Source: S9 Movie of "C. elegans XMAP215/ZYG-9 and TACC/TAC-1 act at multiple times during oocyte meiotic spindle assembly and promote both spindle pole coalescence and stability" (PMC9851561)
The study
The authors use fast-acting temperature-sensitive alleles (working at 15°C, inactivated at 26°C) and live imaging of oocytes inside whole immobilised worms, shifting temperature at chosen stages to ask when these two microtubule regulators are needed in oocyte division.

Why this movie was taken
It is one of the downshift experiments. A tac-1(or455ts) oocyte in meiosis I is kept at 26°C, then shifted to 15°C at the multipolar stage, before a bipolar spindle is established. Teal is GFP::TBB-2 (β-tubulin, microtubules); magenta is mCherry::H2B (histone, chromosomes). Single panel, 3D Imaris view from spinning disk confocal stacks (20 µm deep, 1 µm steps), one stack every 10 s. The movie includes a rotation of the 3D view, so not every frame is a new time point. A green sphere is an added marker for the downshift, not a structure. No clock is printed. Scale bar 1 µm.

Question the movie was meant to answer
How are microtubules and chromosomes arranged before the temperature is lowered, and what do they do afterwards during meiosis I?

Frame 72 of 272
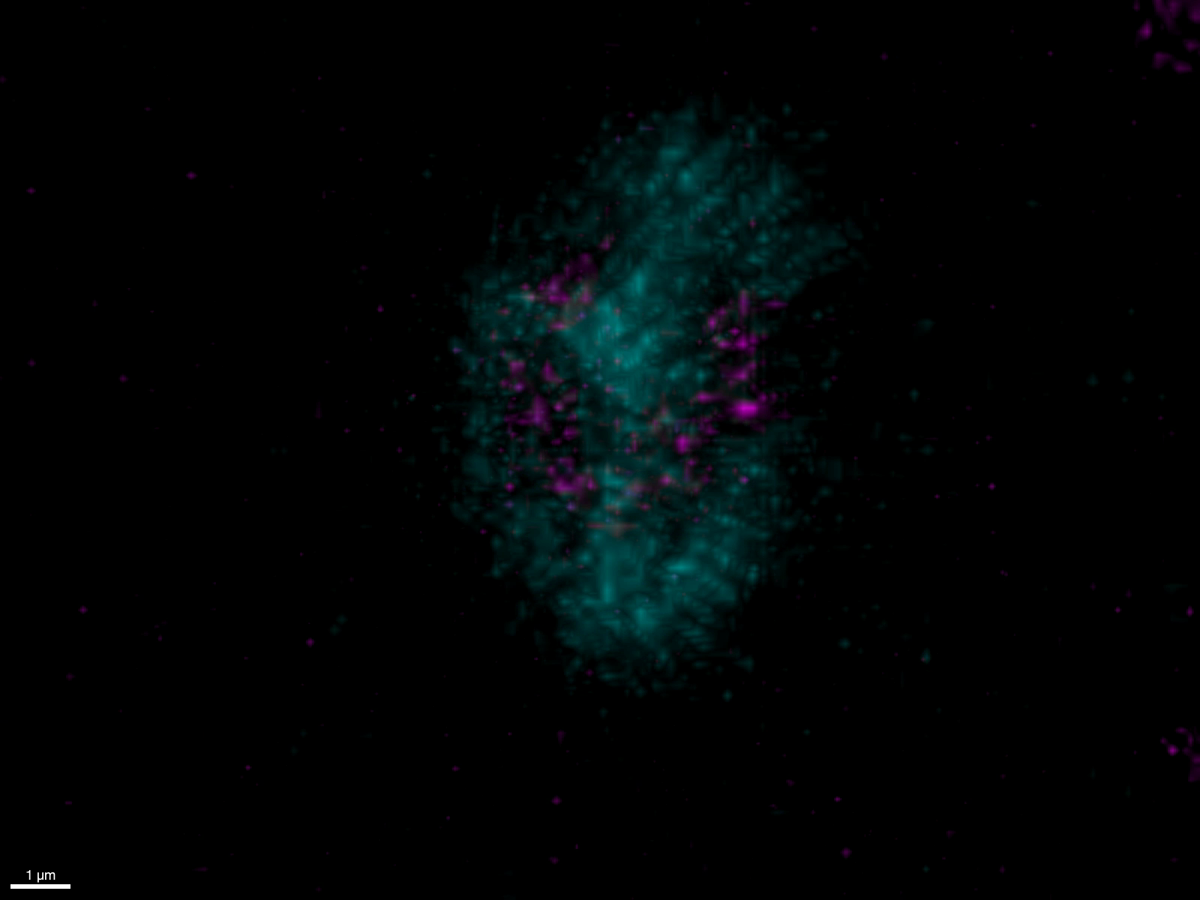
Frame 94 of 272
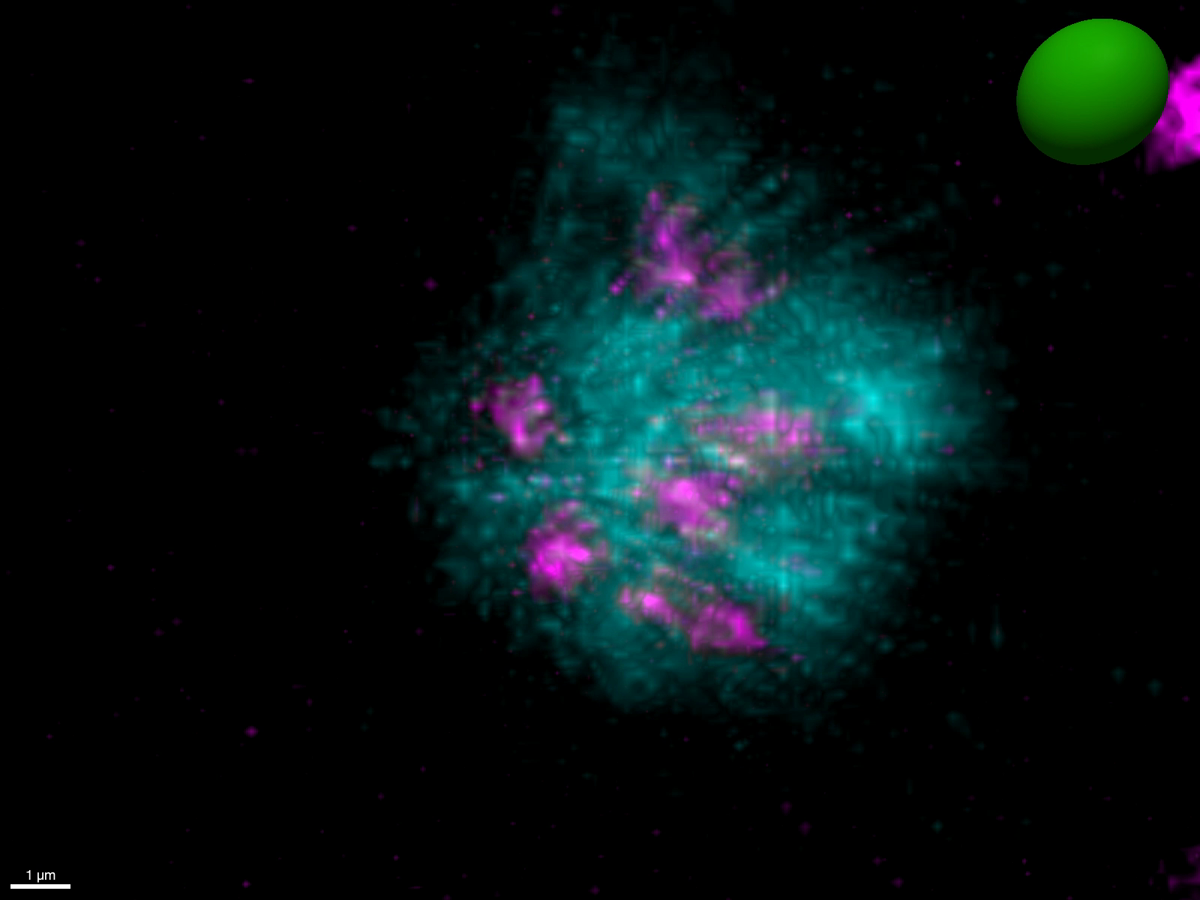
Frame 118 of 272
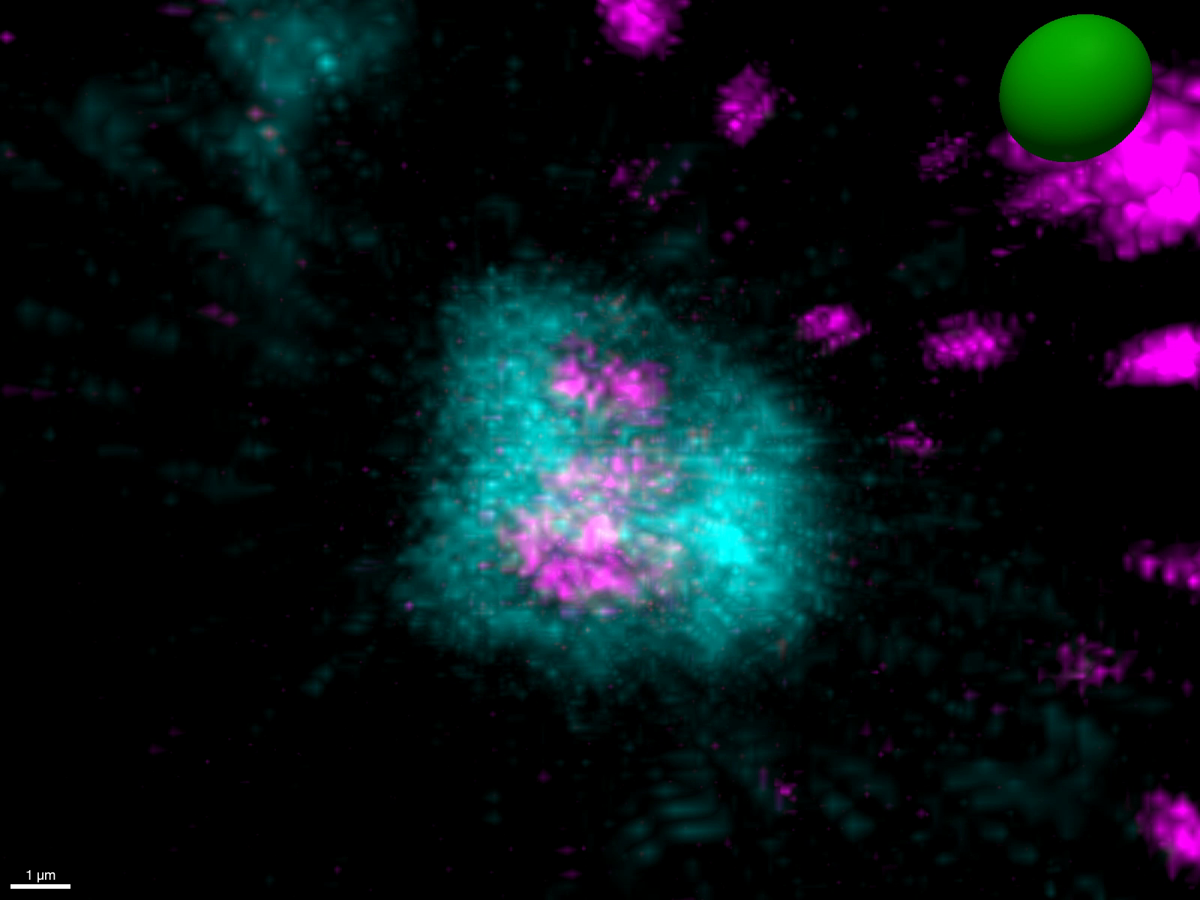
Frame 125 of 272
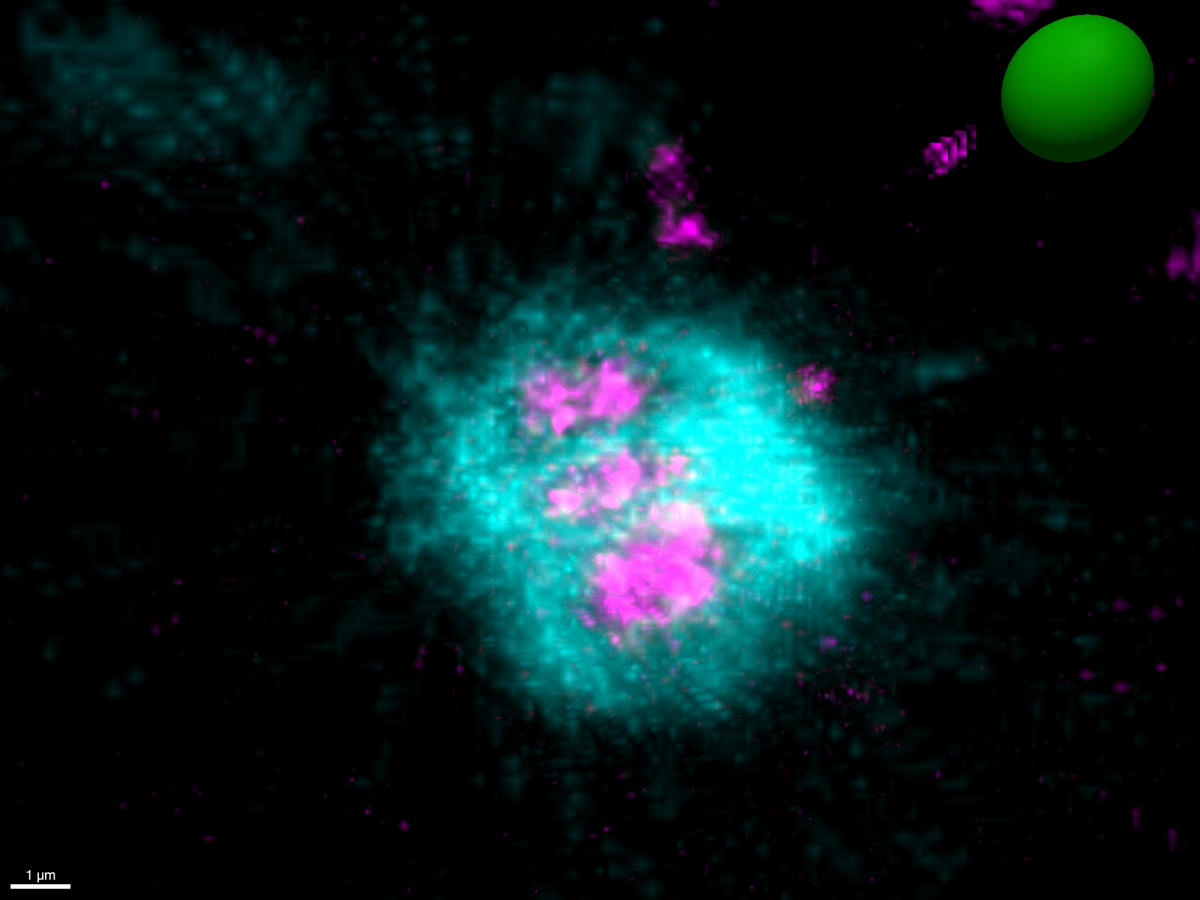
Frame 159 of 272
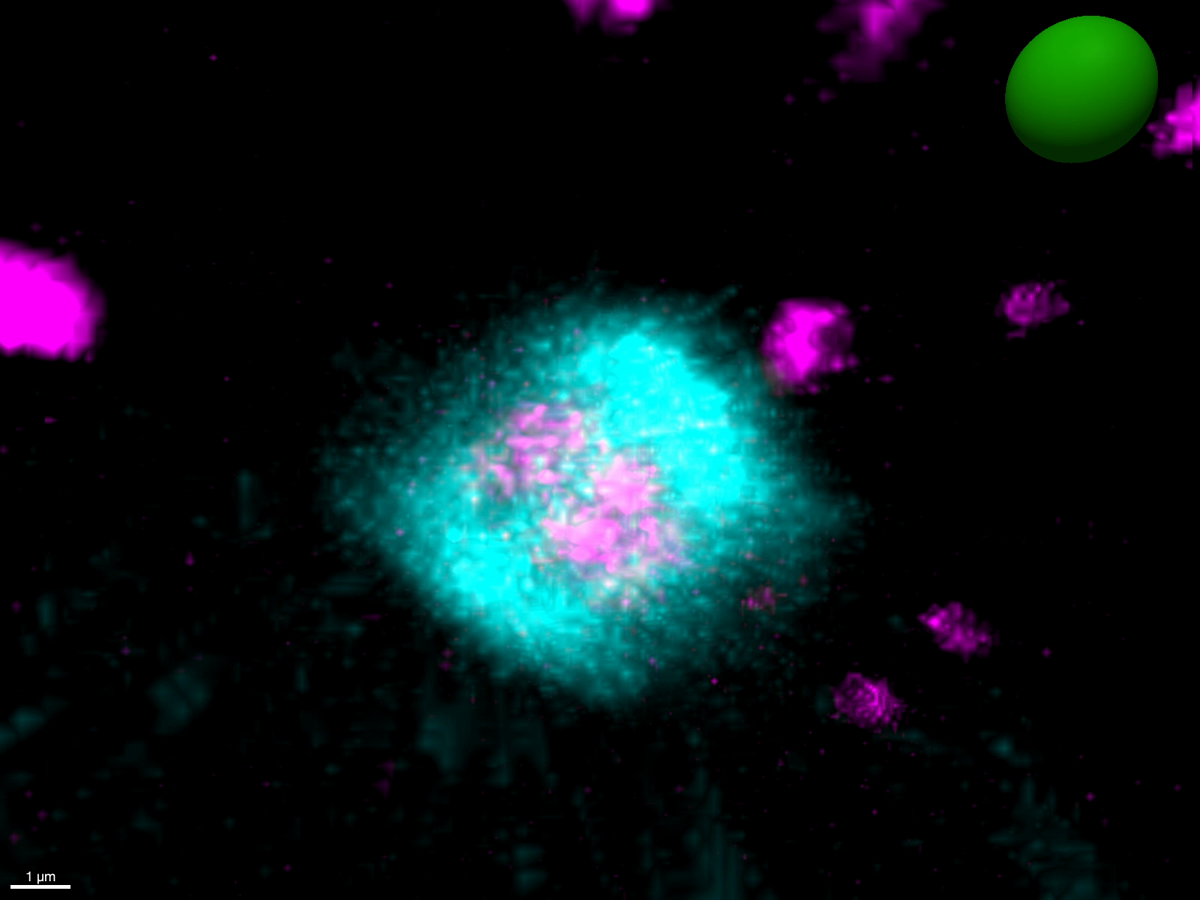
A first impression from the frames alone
An array assembled abnormally without TAC-1 and still multipolar is reorganised after the downshift into one that separates two chromosome sets. Seen: at 72-78 six scattered bivalents lie in an array with no opposed poles. At 86-118 the outline has several corners and lobes. By 148-159 two tubulin masses flank the chromosomes. From 217 two H2B bands separate around a tubulin midzone with no lagging chromatin visible. Inference: the requirement for TAC-1 can be met late, during pole coalescence, and an earlier assembly defect does not commit the oocyte to failure. One oocyte does not exclude delayed progression without rescue, because other work reports two chromosome masses in some ZYG-9-depleted oocytes.

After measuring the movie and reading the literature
Restoring TAC-1 mid-assembly rescues the egg-cell spindle
When worm egg cells lacking the microtubule regulator TAC-1 are cooled so that it should work again partway through spindle building, this cell and the two like it that I opened separate their chromosomes into two groups, as the source paper already reports for 22 of 23 such cells.

C. elegans oocytes build a spindle without centrosomes: microtubules form a cage, then many small poles, which coalesce into two. Without TAC-1 coalescence often fails. Here an oocyte was cooled at the multipolar stage so that TAC-1 should work again.

One test is missing and cannot be run on these files: nothing separates restored TAC-1 from the extra time and cold that accompany every downshift. The cause is therefore inferred.

What is seen holds. The marker appears at frame 74. Scattered bivalents sit in a roughly round array with shifting corners. From about 132, tubulin caps lie on opposite sides, though a faint third lobe remains at 169-188 and saturation hides poles at 180-210. H2B splits by 211-215, and two peaks, in 16 of 16 frames measured, move from 1.8 to 3.7 µm apart. An outside magenta object overlaps one set, so I claim neither equal sets nor absence of laggards from this movie.

Two sets form in 3 of 3 downshifted tubulin movies. The upshifted oocyte S6 keeps one mass; control S1 divides in two. The third lobe does not repeat (1 of 3).

The first reader's interpretation is right for tac-1(or455ts), but not because of this oocyte: at 26°C, 14 of 25 oocytes make two equal sets anyway. The counts carry it: 22 of 23 downshifted, p=0.002 against held oocytes. The seven with cage defects all succeeded, but alone give only p=0.07. The six ASPM-1 oocytes belong to the 23. In these, seven pole splits fell before or within 90 s of the shift and none later, which favours restored protein. Against that, downshifted oocytes have longer before shortening (881 s against 508 s after upshift), and tac-1 poles did not grow abnormally after upshift, so pole growth is not the mechanism in tac-1. This oocyte took about 1120 s, inside the reported range.

None of the main claim is new. The movie's title in the paper says rescue; the text gives the count and the conclusion; Fig 2H shows this oocyte on a matching time base; the unshifted, control-downshift and pole-marker comparisons are in Figs 1, 2, 4, S5, S7, S8 and Table 2. Earlier work described knockdown and acute removal. What is left is one projected third lobe.

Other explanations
(a) Incomplete penetrance: this oocyte would have succeeded anyway. Base rate 14 of 25 for one oocyte, so this movie cannot exclude it; as an explanation of 22 of 23, about 0.02 (p=0.002).
(b) Cold and extra time, not TAC-1. For: tac-1 oocytes take a mean 881 s (520-1280) from downshift to shortening v 508 s (410-680) after upshift; this oocyte took about 1120 s, inside the downshift range. Control downshifts take 868 s, so the slowing is from temperature. Against: splitting events end by 90 s (0 of 6 tac-1 oocytes later), and cold changes tac-1 poles differently from control poles (post-shift slopes: volume p=0.03, intensity p<0.0001). But tac-1 pole growth did not differ from control after upshift (p=0.10, 0.14), so pole growth does not explain the tac-1 defect; the stronger growth data are zyg-9 and I no longer count them for tac-1. As sole cause about 0.12; as contributor, plausible.
(c) Projection or saturation hides poles: true for pole counting at 180-210, but does not create two H2B sets with an empty gap. About 0.01.
(d) A third set hidden in projection: two peaks in 16 of 16 frames; paper scored 1 of 23. About 0.03.

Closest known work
Nearest: PMC9851561 (source, opened): same oocyte, same result and conclusion, with counts and controls; nothing of the main claim is left as new.
PMC7328010 (opened, passages): ZYG-9 RNAi oocytes have interior cage bundles, failed coalescence, and anaphase in three masses 10/20, two 7/20, none 3/20; similar defects for TAC-1. Bipolar spindles also form without a normal cage after lamin loss. Differs: constant knockdown, no restoration.
PMC9757581 (opened, passages): acute ZYG-9 removal splits formed poles; TAC-1 depletion similar. Differs: removal, not restoration.
PMC8963883, PMC11398696 (search abstracts only): dynein/motors and ZYG-8 removed from oocyte spindles; related kind.

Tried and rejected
Outline-corner count as a pole score: gives 3 for two-pole control and for a square S10 array, so descriptive only. Two-cluster H2B split: captured outside objects at main frames 125 and 159 and S6 frames 116 and 124; replaced in the main movie by an axis-restricted profile. Equality of the two sets: outside object overlaps. Tubulin intensity as rescue readout: saturation. Outside magenta object as a lost chromosome: it approaches from outside and similar objects occur in control S1. Unusual delay in this oocyte: rejected, 1120 s lies within the paper's 520-1280 s. Late third lobe as a general feature: came out against, 1 of 3.

